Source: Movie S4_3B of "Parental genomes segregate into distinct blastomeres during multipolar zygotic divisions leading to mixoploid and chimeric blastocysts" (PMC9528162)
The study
The authors follow how the maternal and paternal genomes are distributed when in vitro-fertilized bovine zygotes divide for the first time. They genotype single cells from embryos and, separately, image living zygotes.

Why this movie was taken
It is one of a set of live recordings of individual zygotes, made to watch chromosomes, spindle and cell division directly. The zygote was injected at the pronuclear stage with mRNA for two markers: H2B-mCherry (magenta) labels chromatin and EGFP-MAP4 (green) labels microtubules. No other treatment is described. It is a single panel with both colours overlaid, apparently a 3D rendering. The paper's figure legend indicates spinning disk microscopy for this zygote. Stacks of 100-104 µm, with z-steps of about 1 µm, were taken every 10 min for up to 12 h. No clock or scale bar is visible in the frames checked.

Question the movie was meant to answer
How do the chromosomes and microtubules behave during the zygote's first division, how does the cell divide, and where does the chromatin end up?

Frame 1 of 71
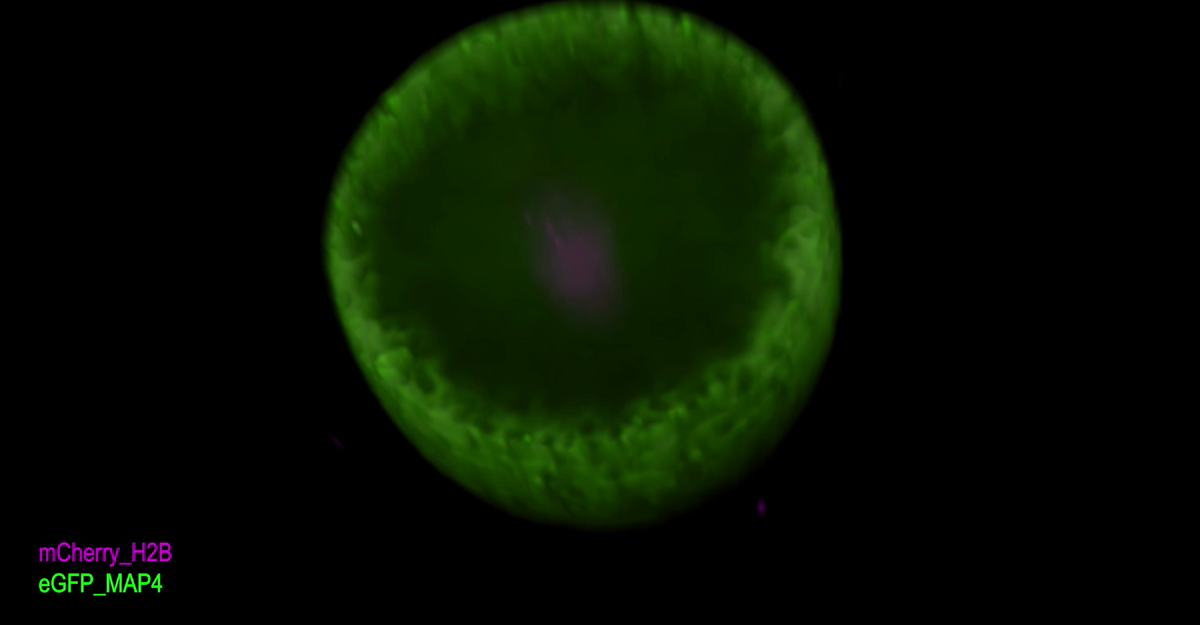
This is a one-cell bovine embryo, still carrying its two parental genomes. After fertilization, egg and sperm chromatin each form a pronucleus. The two normally migrate together near the cell centre, replicate their DNA and condense their chromosomes before the envelopes break down. Microtubules then build a spindle around both sets; in cattle the sperm usually brings in the centrioles, and work in mouse and bovine zygotes shows that the parental genomes can at first be gathered separately. H2B-mCherry will show whether all the chromosomes reach the daughter nuclei, and EGFP-MAP4 how many poles and what spindle geometry direct them there.

The zygote is now undivided, with no furrow and no resolvable spindle, and its chromatin forms one diffuse, roughly central H2B patch. This best fits closely apposed pronuclei before mitosis, although two separate nuclei cannot be distinguished and early condensation cannot be excluded. MAP4 fills the outer cytoplasm as a mottled shell; the dark gaps are probably lipid droplets and other organelles that exclude it. The dim interior need not lack microtubules, because lipid-rich bovine cytoplasm scatters light from deep planes. The small H2B-channel specks outside the cell are of uncertain origin, perhaps sperm heads or debris.

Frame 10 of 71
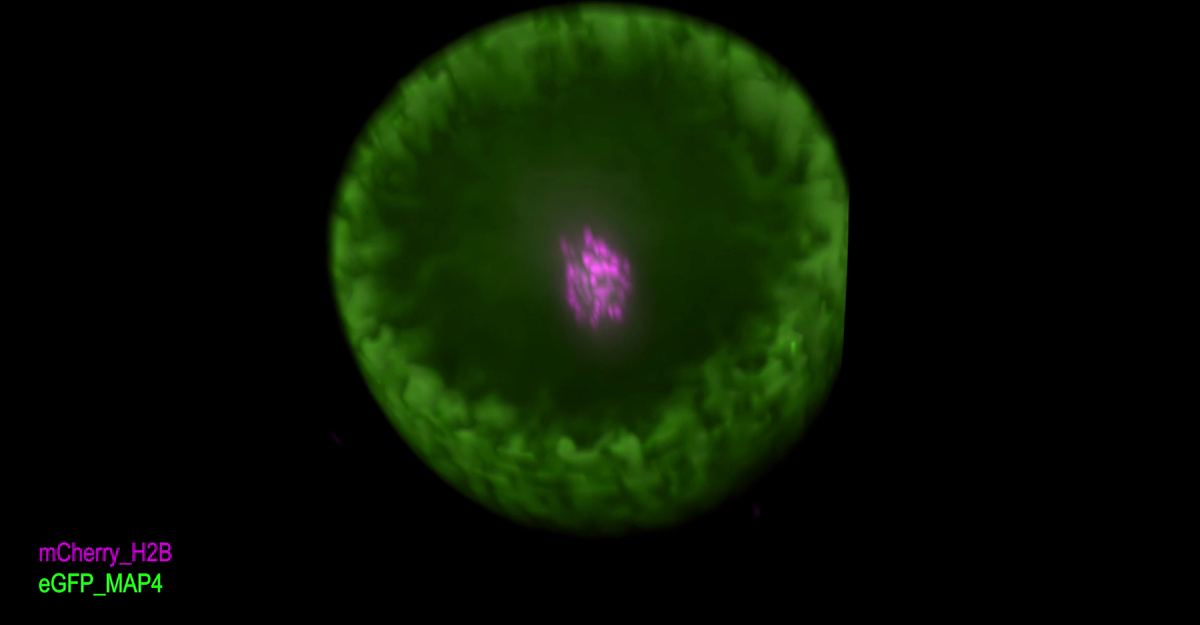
The zygote has entered mitosis and is gathering its chromosomes into one compact group. The H2B patch stayed mostly diffuse through frame 4 and turned grainy in frame 5; by frame 6 it had resolved into short, bright condensed chromosomes, which brightened further in frames 7 and 8. The diffuse nuclear pool thinned as they appeared, so the pronuclear envelopes have probably broken down, although no marker shows them.

The chromosomes first lay in a long, roughly two-lobed array along the axis of the earlier patch, which supports two adjoining pronuclei, though H2B cannot tell maternal from paternal. By frame 9 they had drawn into a rounded cluster with a sparse centre, now partly filled. This suggests prometaphase, with microtubule motors and kinetochore attachments probably pulling the sets together around a young spindle. Still, MAP4 resolves no spindle or poles here. Peripheral MAP4 has become patchier, perhaps as interphase microtubules reorganise. No chromosome visibly lies apart.

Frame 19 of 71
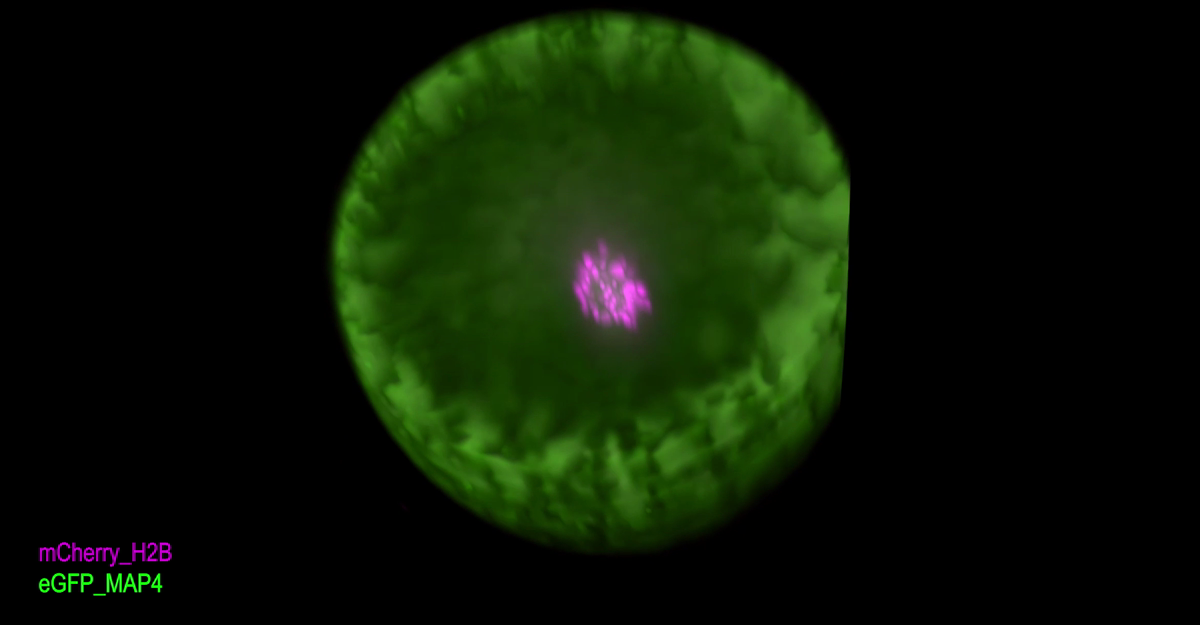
The zygote is held in mitosis, with its condensed chromosomes still together and no anaphase 13 frames after they appeared. That is over 2 h at the stated 10-minute step, but only about half an hour at the 2.5-minute step used for the same kind of stack in light-sheet recordings of bovine zygotes (PMC8563290). Individual chromosomes change places, from a loose rosette to rough rows around frame 13 and then a rounder group, but the cluster's overall extent barely changes and no chromosome strays visibly. Microtubules are probably still correcting kinetochore attachments, with the spindle assembly checkpoint delaying separation. In mouse zygotes the first mitosis is also prolonged because the anaphase-promoting complex is activated late (PMC5575289), so a delay need not mean faulty attachments.

The rounded array with gaps could be a metaphase plate seen face-on, its spindle pointing along the viewing axis, or a prometaphase group not yet aligned. MAP4 still shows no spindle or poles to decide this or count them, and the two parental sets cannot be told apart. Peripheral MAP4 has gathered into broader, smoother patches, notably along one flank, perhaps through rearrangement of microtubules and organelles, but no furrow has formed.

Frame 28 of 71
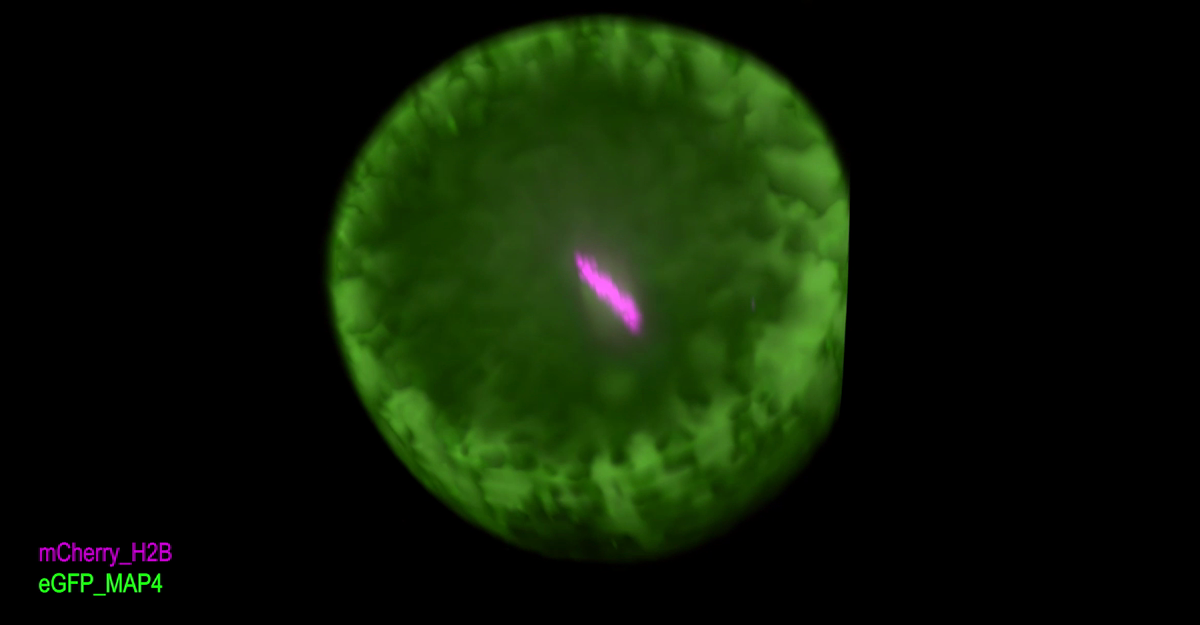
The zygote has brought its chromosomes onto a metaphase plate, now seen edge-on as one compact bar. Over four frames (23 to 27), the group went from two loose lobes to a half-formed plate, with one half flat and the other still splayed, and then to a tight line about three times longer than wide. A flat plate turning from face-on to edge-on would keep its length, as this group roughly does, but that uneven stage favours real congression, perhaps with some spindle rotation. Kinetochore microtubules and chromokinesins probably drive it. The lobes could be the two parental sets, but H2B cannot show that.

A pale haze flanks the plate, possibly spindle MAP4, but no poles resolve. A bipolar spindle would lie across the plate, so chromatids should separate perpendicular to it. No chromosome visibly lags; a very faint speck between plate and cortex in frames 27–28 is too weak to call chromatin. There is no anaphase or furrow 22 frames after condensed chromosomes appeared.

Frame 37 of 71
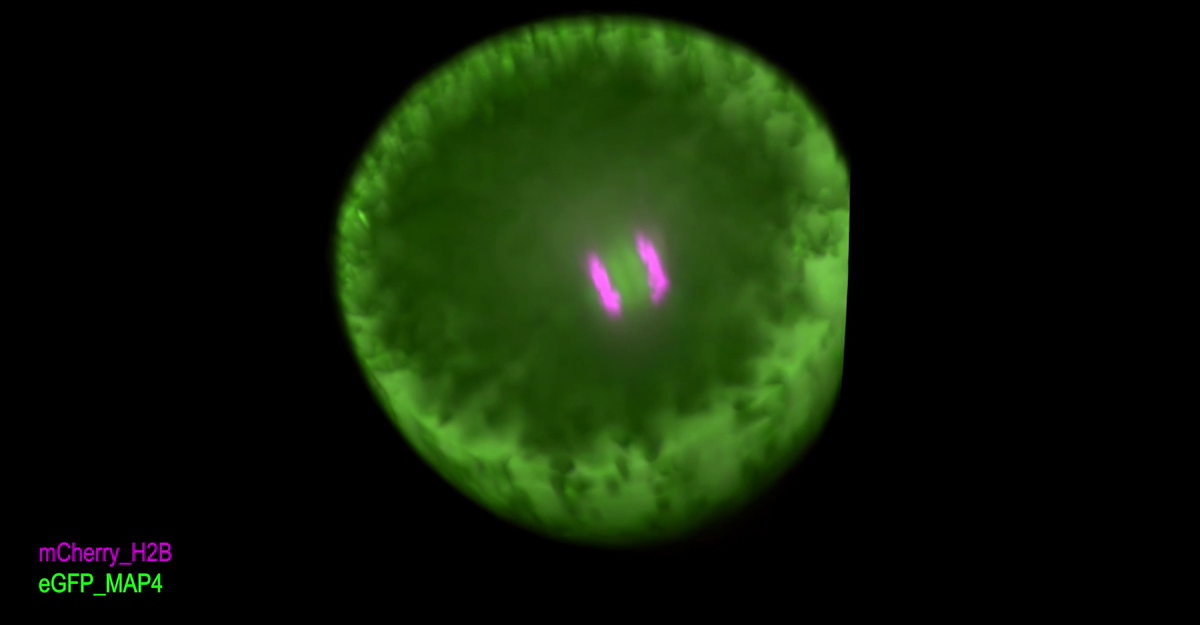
The zygote has entered anaphase: its single metaphase plate has split along its length into two parallel chromosome sets, moving apart perpendicular to it. The plate is intact in frame 29, thickens in frame 30 and is split by frame 31; the gap widens quickly at first, then more slowly. Separase has probably cleaved cohesin, letting kinetochore microtubules pull sister chromatids poleward. The sets are similar in size and shorten end to end, suggesting compaction.

MAP4 now fills the space between them, clearest here, as expected of a central spindle whose sliding microtubules push the halves apart. This supports reading the earlier haze as spindle and favours a bipolar spindle, though the poles remain unresolved. No bridge spans the gap. A faint fleck between the sets in frames 35–36 is not seen now, and a thin H2B projection from one end of one set in frames 34–36, perhaps a trailing chromosome arm, is drawn in by frame 37. H2B cannot show whether each set holds both parental genomes. There is no furrow yet. The separation has taken six or seven frames: about an hour at the stated 10 minutes, slow for anaphase, but roughly 15 minutes at the 2.5-minute interval of comparable bovine recordings (PMC8563290), which fits better.

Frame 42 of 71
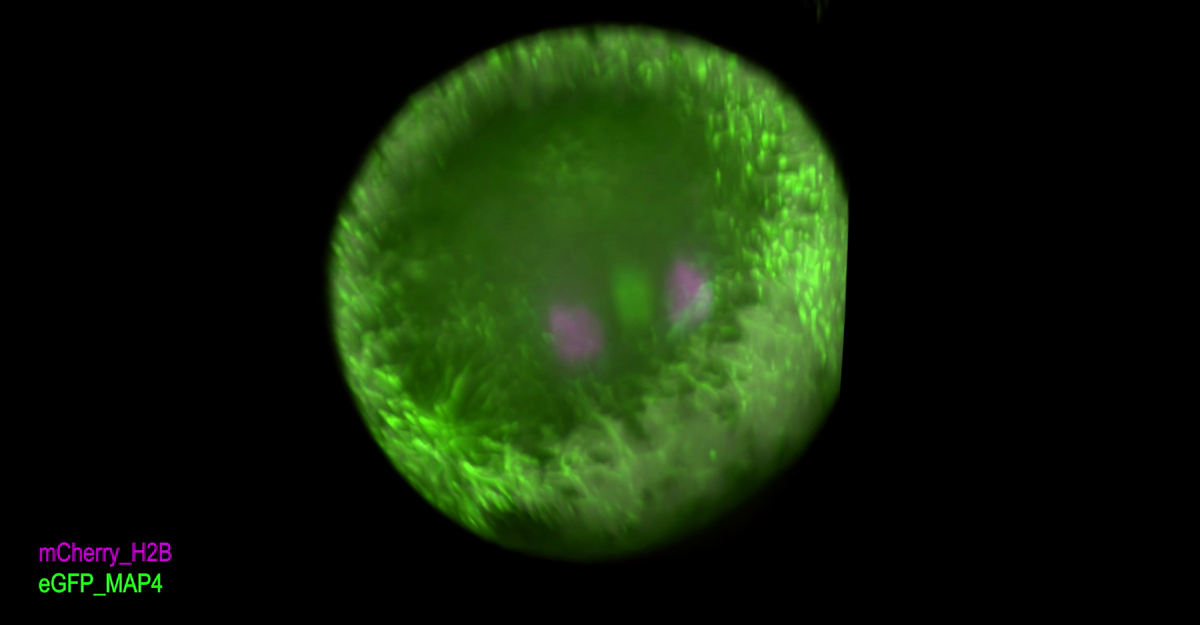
The zygote is leaving mitosis. Its two chromatid sets travel further apart, roughly doubling their separation, and from frame 39 they turn from sharp bars into dimmer, rounded, diffuse H2B masses. Falling Cdk1 activity has probably allowed decondensation and nuclear envelope reassembly, although no envelope marker shows this, and light scatter may add to the blur.

Between the sets, MAP4 resolves into a few parallel bundles, confirming a central spindle. It stays about the same length while gaps open between it and the chromatin, so sliding there may not be the only force; dynein pulling on astral microtubules probably contributes. Fibrous MAP4 appears in the outer cytoplasm beyond one set from frame 39, then beyond the other by frame 41. This fits telophase asters growing toward the cortex, although renewed cortical microtubule assembly could look similar.

No furrow has formed. No bridge or laggard is visible; isolated H2B flecks in frames 38 and 40 do not persist as a trackable body.

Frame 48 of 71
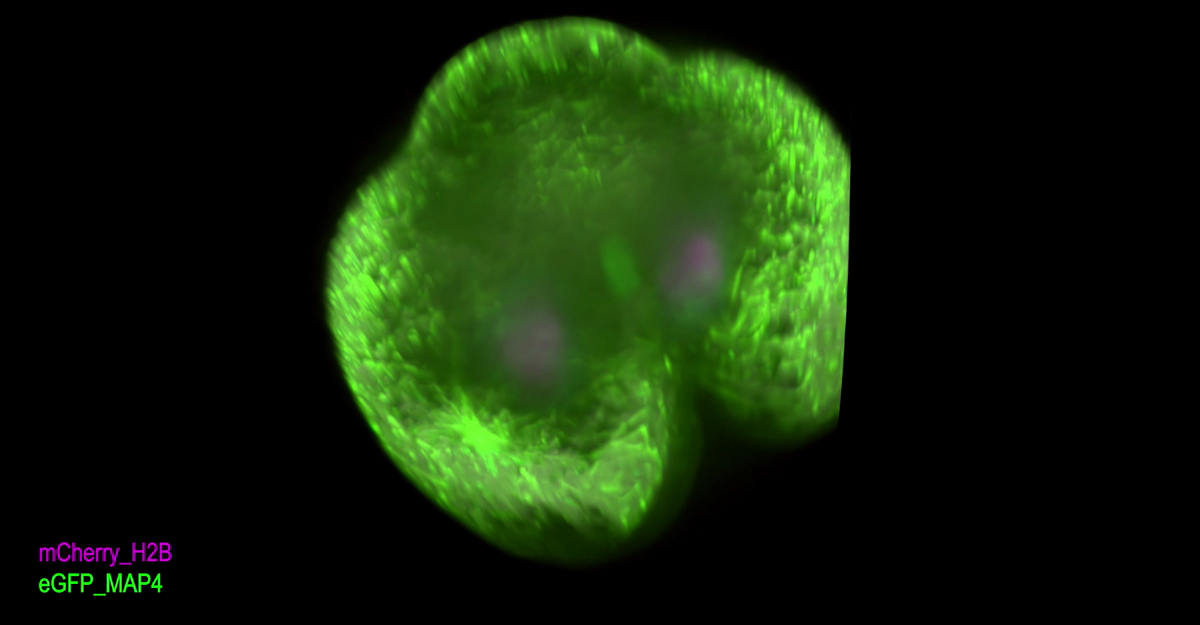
The zygote has begun cytokinesis, and its cortex is constricting in more than one place. A shallow dent appears in frame 46 on the side nearer the off-centre spindle, and two frames later it is a deep cleft heading toward the gap between the chromatin masses. Central-spindle MAP4 there narrows and tilts roughly in line with it, so midzone signals such as centralspindlin and Ect2 are probably activating RhoA and an actomyosin ring.

Two further notches form on the opposite side in frames 47–48, outlining a third lobe. This suggests attempted cleavage into three cells, though transient cortical contraction remains possible. A patch of short MAP4 fibres had already appeared in this region by frame 43, before any notch, so microtubules may help to set the extra furrows; it has no focus and could simply be cortical regrowth. Only two H2B masses are visible, dimmer and rounder as nuclei probably re-form, and none is clearly in the third lobe.

In the lobe on the other side of the main cleft, the MAP4 fan near the cortex condenses into a bright focus by frames 45–46, supporting an aster. It lies well away from chromatin. In other bovine zygotes a centrosome can be left isolated in the cytoplasm (PMC8563290), so this may be a detached or extra aster; MAP4 cannot show whether it contains a centrosome.

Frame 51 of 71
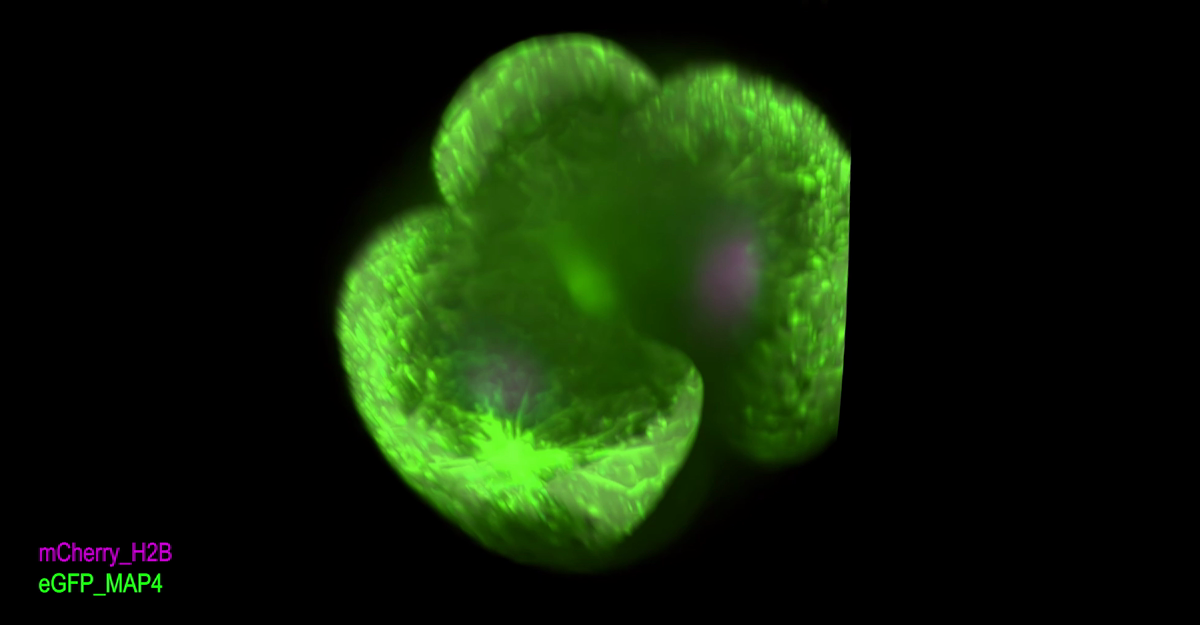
The zygote is driving its three-way cleavage forward rather than relaxing it, which makes a transient cortical contraction less likely. Both notches around the third lobe persist and the one beside the aster-bearing lobe deepens clearly, while the main cleft rounds off that lobe's edge. Actomyosin contraction is probably continuing at all three sites, but the lobes still appear joined centrally.

The two H2B masses move further apart, one into each of the larger lobes, and remain diffuse as nuclei probably re-form. No H2B is visible in the third lobe, so it may become anucleate, although weak deep chromatin could be missed. The MAP4 fibres in that lobe scatter by frame 51 without gathering into a focus, so they give no sign of an aster like the one across the notch.

Central-spindle MAP4 brightens into a band across the axis between the masses, near where the furrows converge, consistent with midzone compaction.

The aster grows long rays, and the nearby H2B mass approaches it in this view. This weakens my extra-aster reading: it may be that nucleus's own centrosomal aster, with dynein drawing them together, though their depths may differ.

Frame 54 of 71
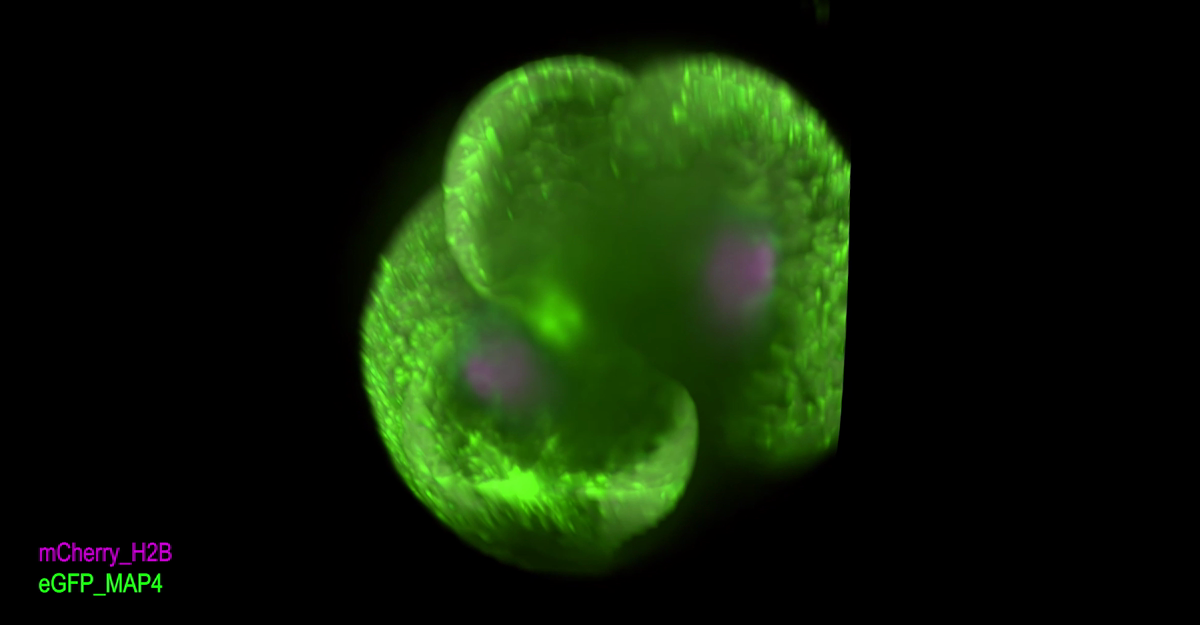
The zygote is concentrating its cleavage on the remains of the spindle. The notch between the third lobe and the aster-bearing lobe ingresses steadily, until its tip lies beside the central MAP4. The main cleft approaches from the opposite side, and together they nearly cut off the aster-bearing lobe. The MAP4 band shortens into a bright spot between the tips, as expected when a furrow compacts midzone microtubules into a midbody. Closure and abscission are not shown.

The furrow between the third lobe and the other large lobe has not deepened and looks shallower, so three-way cleavage is less certain than I suggested. Those lobes may remain one cell, although rotation could hide a boundary. The third lobe still shows no H2B.

Both H2B masses stay diffuse, with a brighter spot on one side, probably uneven chromatin in re-forming nuclei. The aster loses its long rays and its gap to the nearby mass widens, reversing the approach I cited; that weakens its assignment as that nucleus's own centrosomal aster.

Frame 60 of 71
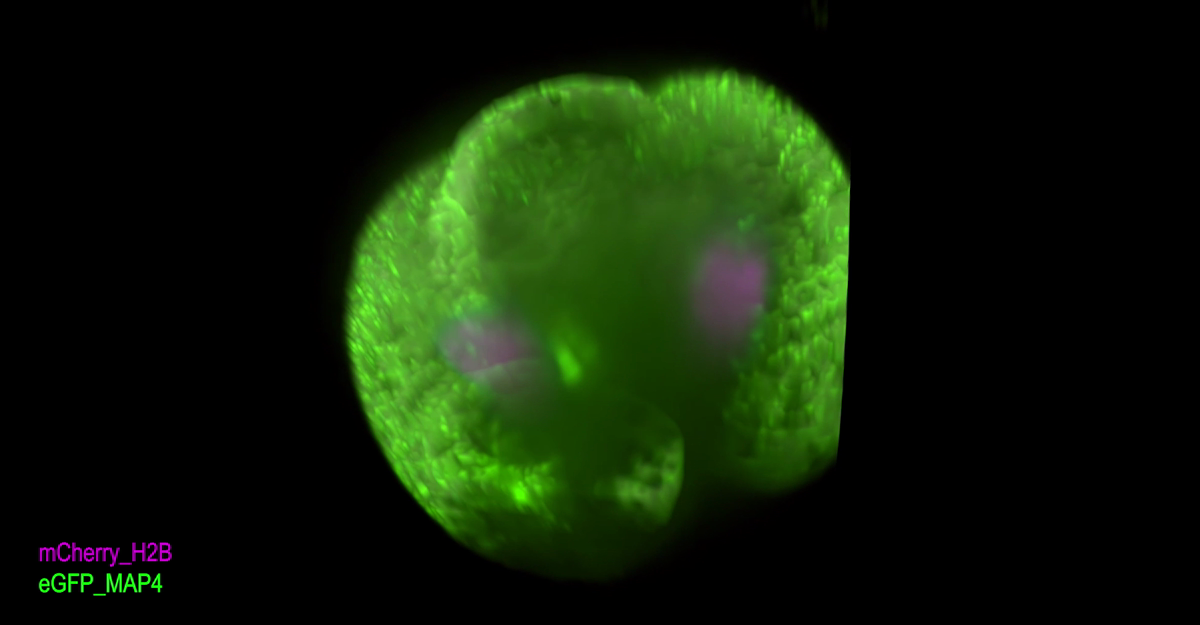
The zygote is settling out of cleavage: its lobes stop rounding up and flatten against one another. The outer notch between the third and aster-bearing lobes shallows from frame 56. Falling actomyosin tension and growing cell contact could explain this; furrow regression cannot be excluded. The main cleft persists, and the notch beside the other large lobe remains shallow.

Central MAP4 sharpens into two short parallel bands across the spindle axis by frames 56–58, then shrinks and dims. This fits a midbody whose dense overlap excludes the marker, probably with microtubule disassembly; abscission is not shown.

Both H2B masses broaden and become more even, supporting nuclear growth. An edge now crosses the mass nearer the aster. It could be another boundary or an overlying surface fold, so my placement of that nucleus in the aster-bearing lobe is less secure. The third lobe still shows no clear separate nucleus.

The aster's long rays return in frame 55, so their earlier loss was temporary; it then breaks up into a smaller, weaker focus.

